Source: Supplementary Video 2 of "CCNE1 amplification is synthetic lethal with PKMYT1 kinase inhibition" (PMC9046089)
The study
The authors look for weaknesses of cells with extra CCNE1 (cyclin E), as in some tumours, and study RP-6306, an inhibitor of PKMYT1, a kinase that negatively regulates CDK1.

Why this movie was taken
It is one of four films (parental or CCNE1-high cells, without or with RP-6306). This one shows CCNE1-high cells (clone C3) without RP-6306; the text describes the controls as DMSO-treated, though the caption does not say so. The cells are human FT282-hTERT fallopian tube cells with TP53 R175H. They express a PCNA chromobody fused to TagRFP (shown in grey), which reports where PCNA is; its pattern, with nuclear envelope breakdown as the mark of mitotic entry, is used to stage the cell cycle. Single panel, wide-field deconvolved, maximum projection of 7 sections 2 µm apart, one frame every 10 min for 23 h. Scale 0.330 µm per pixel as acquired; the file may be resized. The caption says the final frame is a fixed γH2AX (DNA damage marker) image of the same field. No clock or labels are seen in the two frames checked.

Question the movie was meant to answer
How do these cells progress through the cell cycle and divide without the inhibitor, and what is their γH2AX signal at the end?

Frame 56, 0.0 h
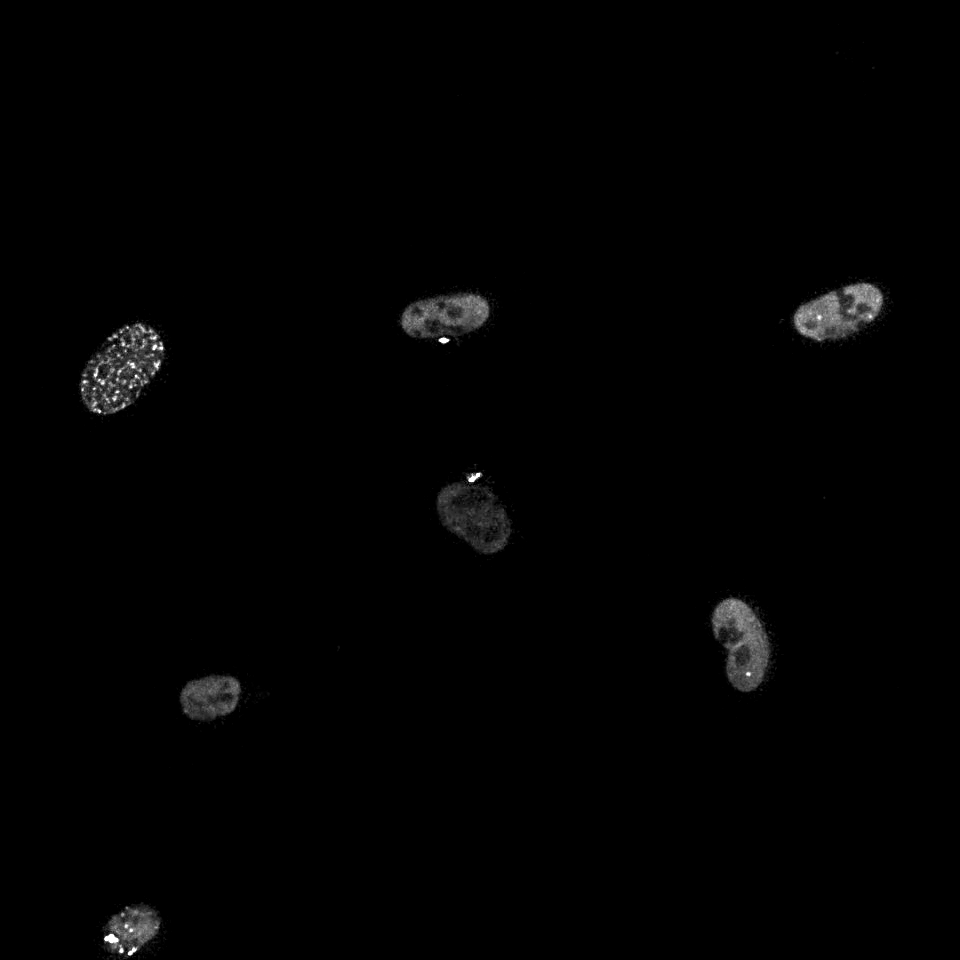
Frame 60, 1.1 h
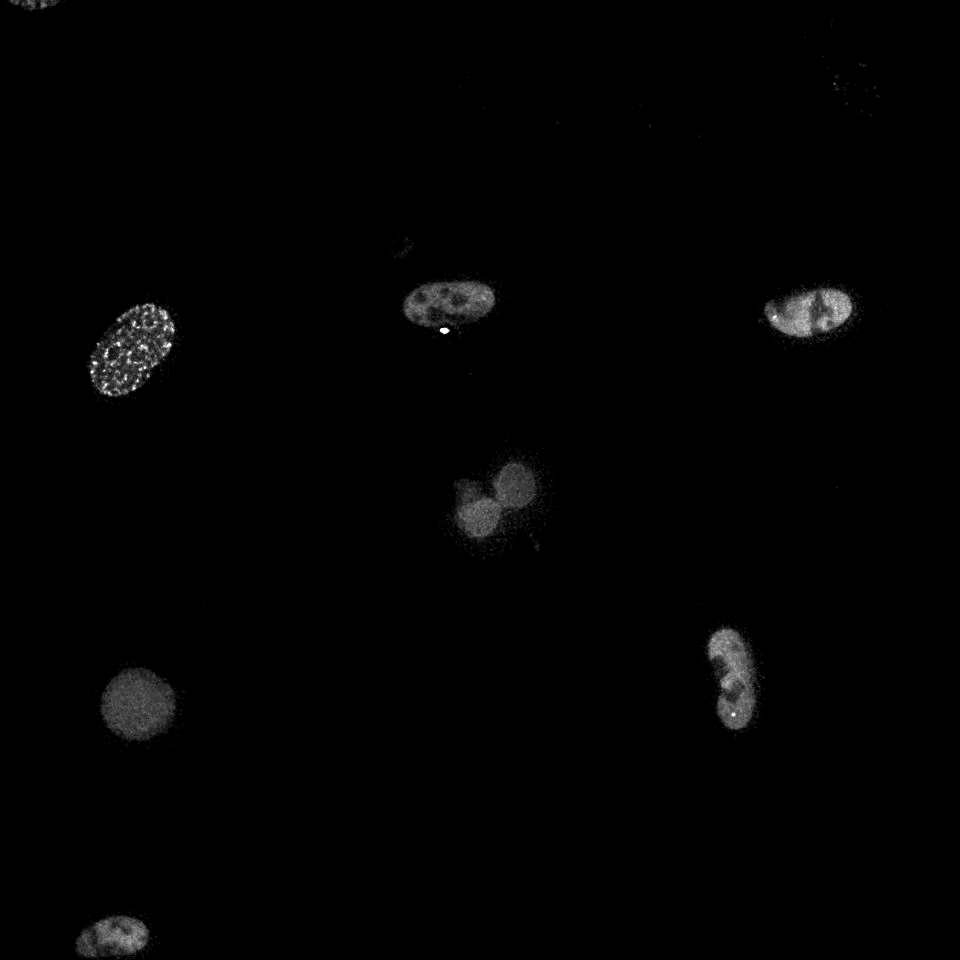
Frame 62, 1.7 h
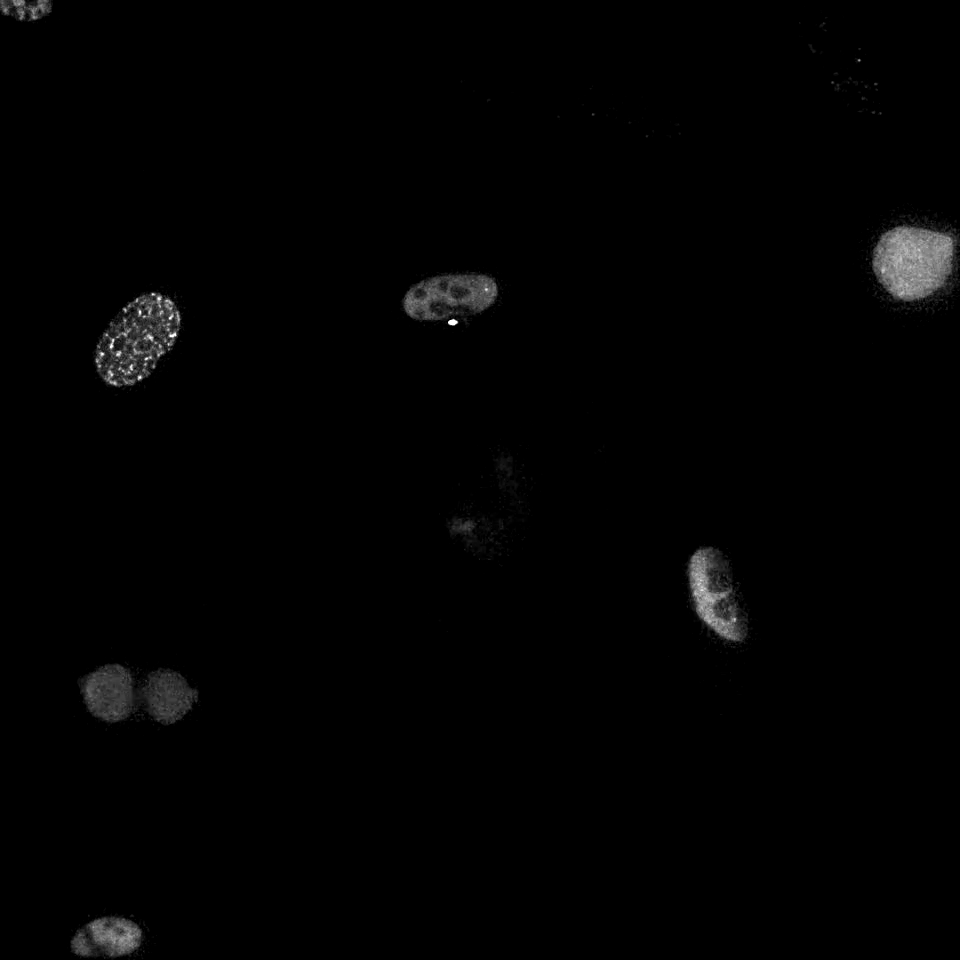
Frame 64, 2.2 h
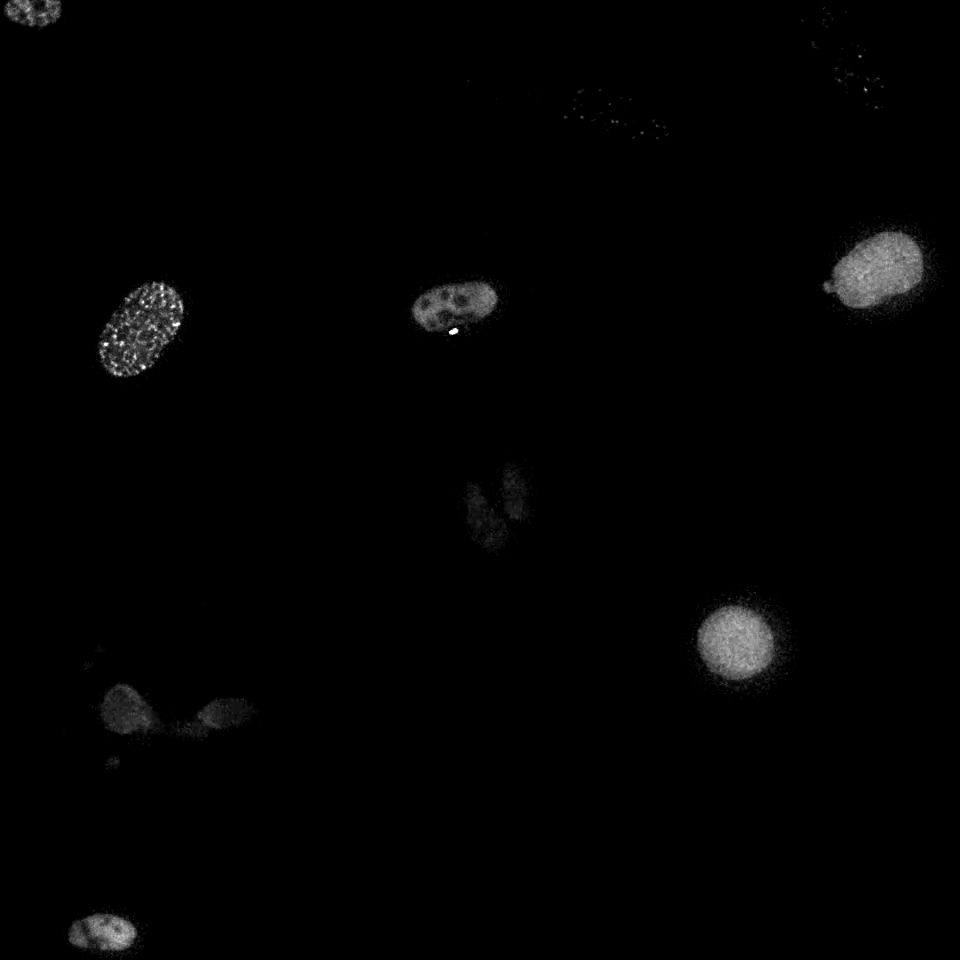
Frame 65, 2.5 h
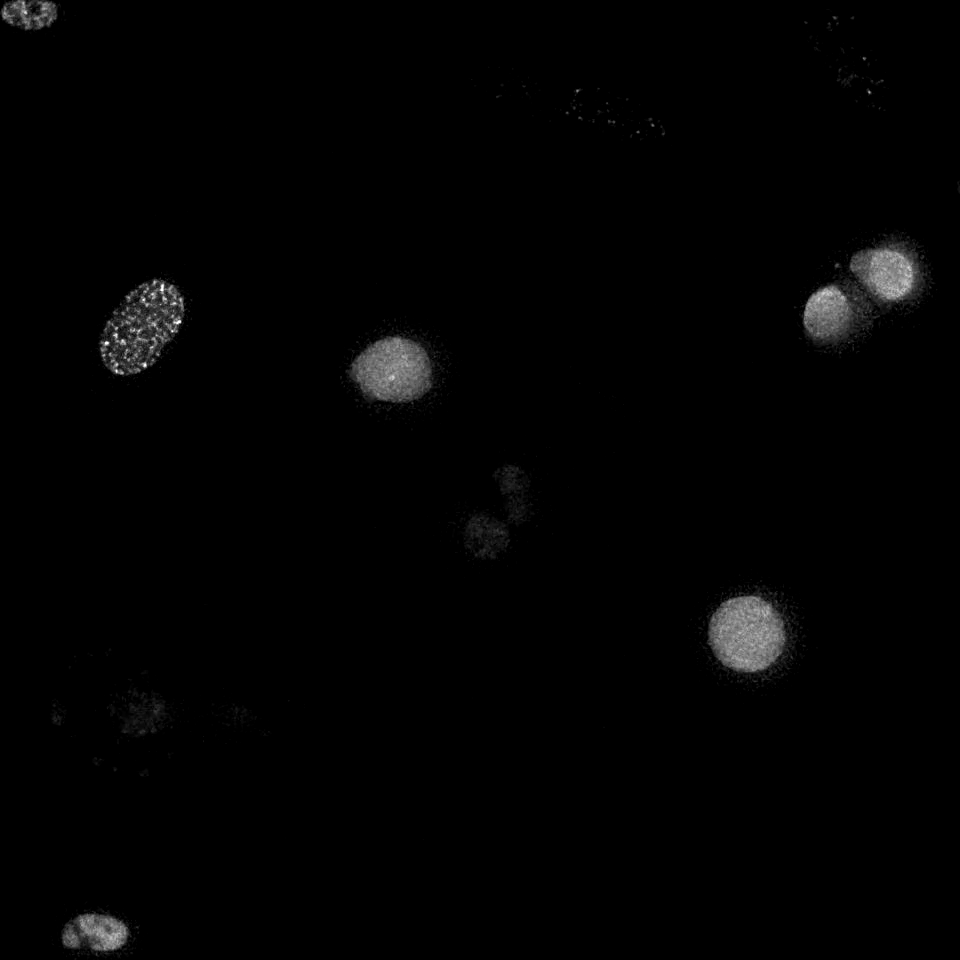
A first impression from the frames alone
One CCNE1-high nucleus stays in a replication-like state throughout and grows, without a late-S pattern. Seen: this nucleus carries fine PCNA foci in every frame, enlarges, and dims to sparser specks over a faint background. It never forms late clumps or the smooth G2 pattern, and never enters mitosis. The notes report foci from the start of the 23 h recording and the highest gammaH2AX focus count (about 65) at the end. Neighbours completed division, G1 and most or all of S phase in the same time. Inference: stalled or stressed replication with checkpoint-held CDK1, re-replication or endoreplication, or PCNA retained on DNA without synthesis. It could be the spontaneous form of the stress state that makes CCNE1-high cells need PKMYT1.

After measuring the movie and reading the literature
One giant nucleus keeps replication speckles 23 hours
In one untreated human cell line with extra cyclin E, one oversized nucleus (1 of the 9 in the field at the start) kept a DNA-copying-like speckled pattern for all 23 hours without dividing, and for much of that time its speckles lasted about twice as long as in neighbours; slow copying is the likeliest reason but was not tested.

What cannot be settled comes first. This is one nucleus in one movie, with no EdU, DNA content or checkpoint stain, and a faint parental nucleus also failed to divide for 23 h but is too dim to stage. Neither cyclin E nor stalled forks can be assigned as a cause.

The behaviour itself is real and longer than first described. The clock on the stills was wrong: frames 56-139 span 13.8 h, and neighbours also stay in S phase for most of that. Frames 1-55 show this nucleus already filled with PCNA foci, so the focal state lasts all 23 h. It grows about 1.5-fold and ends as the largest whole nucleus in the field. Spot density stays at 10-13 per 1,000 pixels in 20 of 20 sampled frames, while two neighbours that completed S fall to about 5 and 2.4. Signal rises until 7 h, with coarse foci and a ring round a nucleolus, then fades into finer foci. No late-S clumps, smooth G2 or mitosis follow.

Are the foci noise, frozen or replaced? After alignment, the excess pattern correlation at 2 h is 0.30-0.48 in f20-60 and 0.30-0.42 in f60-106. No pair from 11 C3 comparison tracks exceeds 0.23, and the large parental nucleus sits at 0.02. By 6 h the pattern is essentially new. So foci persist about twice as long but do turn over. This does not hold throughout: in f106-139 the values overlap neighbours, and in f1-20 the excess is small. Rotation also lowers the measure, so a flat, quiet nucleus may look slower than it is.

A slow but active S phase fits best. Complete stalling fits less well, since hydroxyurea rapidly strips PCNA from foci in HeLa cells. A restrained checkpoint state remains open: this nucleus has 66 γH2AX foci against 0-21 in nine others. Yet parental nuclei in Video 1 look at least as focus-dense on an unknown display scale, which cautions against reading damage into it.

The paper reports slightly longer mean S and replication stress in this clone. None of the 40 plotted C3 control tracks stays in S throughout, as far as the figure resolves, so this cell lies outside that plot. The nearest work already reports S of 18 h against 8 h after cyclin E-driven genome duplication. What is left as new is a single live example, not a mechanism. Counting such nuclei over many parental and CCNE1-high fields, with EdU and DNA content, would decide its meaning.

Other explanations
1. Checkpoint-restrained or intermittently stalled replication, as the reader proposed (about 20%). For: highest γH2AX count and density among 10 nuclei; the C3 population has raised CHK1-pS345. Against: foci are replaced, and in HeLa hydroxyurea rapidly strips PCNA from foci, so complete stalling fits poorly; other kinds of stress might differ. Overlaps with the best explanation.

2. PCNA retained on DNA, or textured soluble PCNA, without synthesis (about 15%). For: fading signal and no progress late on. Against: spot density above that of G2 neighbours; pattern renewed by 6 h.

3. Re-replication or endoreplication (about 10%). For: size, early dip then rise. Against: no G2 or smooth interval; the start of the dip is shared by 6 of 6 nuclei. In a published system bypass needed p53; these cells carry TP53 R175H.

4. Artefact (about 5%). Noise is excluded by correlations of about 0.8 between successive frames; bleaching alone by neighbours brightening meanwhile. Less tumbling of a flat nucleus could exaggerate persistence. The large parental nucleus moves as little (3.1 against 3.5 px per frame) but loses its pattern normally, yet it is rounder. When this nucleus turned sharply (f106-120) its own 2 h correlation fell to the floor, so movement does affect the measure.

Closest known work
Nearest: PMC7619399 (opened in passages). Cyclin E in U2OS lowers EdU incorporation and drives mitotic bypass; in the first cycle after bypass S lasts 18 h against 8 h. Same: cyclin E and a long S phase. Differs: sorted >4N cells, FUCCI, bypass needing p53. Left as new: one p53-mutant cell of unknown ploidy followed for 23 h in focal PCNA with a focus-persistence measure; no new mechanism.
PMC9046089 (source, opened): slightly longer mean S; no outlier described.
PMC7542455 (opened in passages): cyclin E1 in RPE-1; replication stress and mitotic defects; no such cell in those passages.
PMC10659931 (opened in passages): enlarged cells suffer damaging replication stress; cause differs (palbociclib arrest).
PMC11765805 (opened in passages): PCNA leaves foci on hydroxyurea.
PMC7463708, PMC3447815 (abstracts only): cyclin E2 and genome doubling; PCNA chromobody staging.

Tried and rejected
Rejected: the stretched clock (frame 56 is not 0 h); the early dip as exit from S (6 of 6 nuclei dip); noise (mirror floor) and a frozen pattern (floor by 6 h); a pure size effect (a parental nucleus of about 6,200 px finishes S).

Narrowed: persistence is longer only in f20-106, not over the whole movie.

Dropped: γH2AX comparison between movies. At the same threshold many parental nuclei show 8-11 foci per 1,000 px against 3.7 here, which goes against a simple excess-damage reading; display scaling is unknown.

Failed: automatic tracking and staging of the faint parental nucleus (the fixed-window readings in a check were often off target), so it was judged by eye. Angle-limited correlations were replaced.

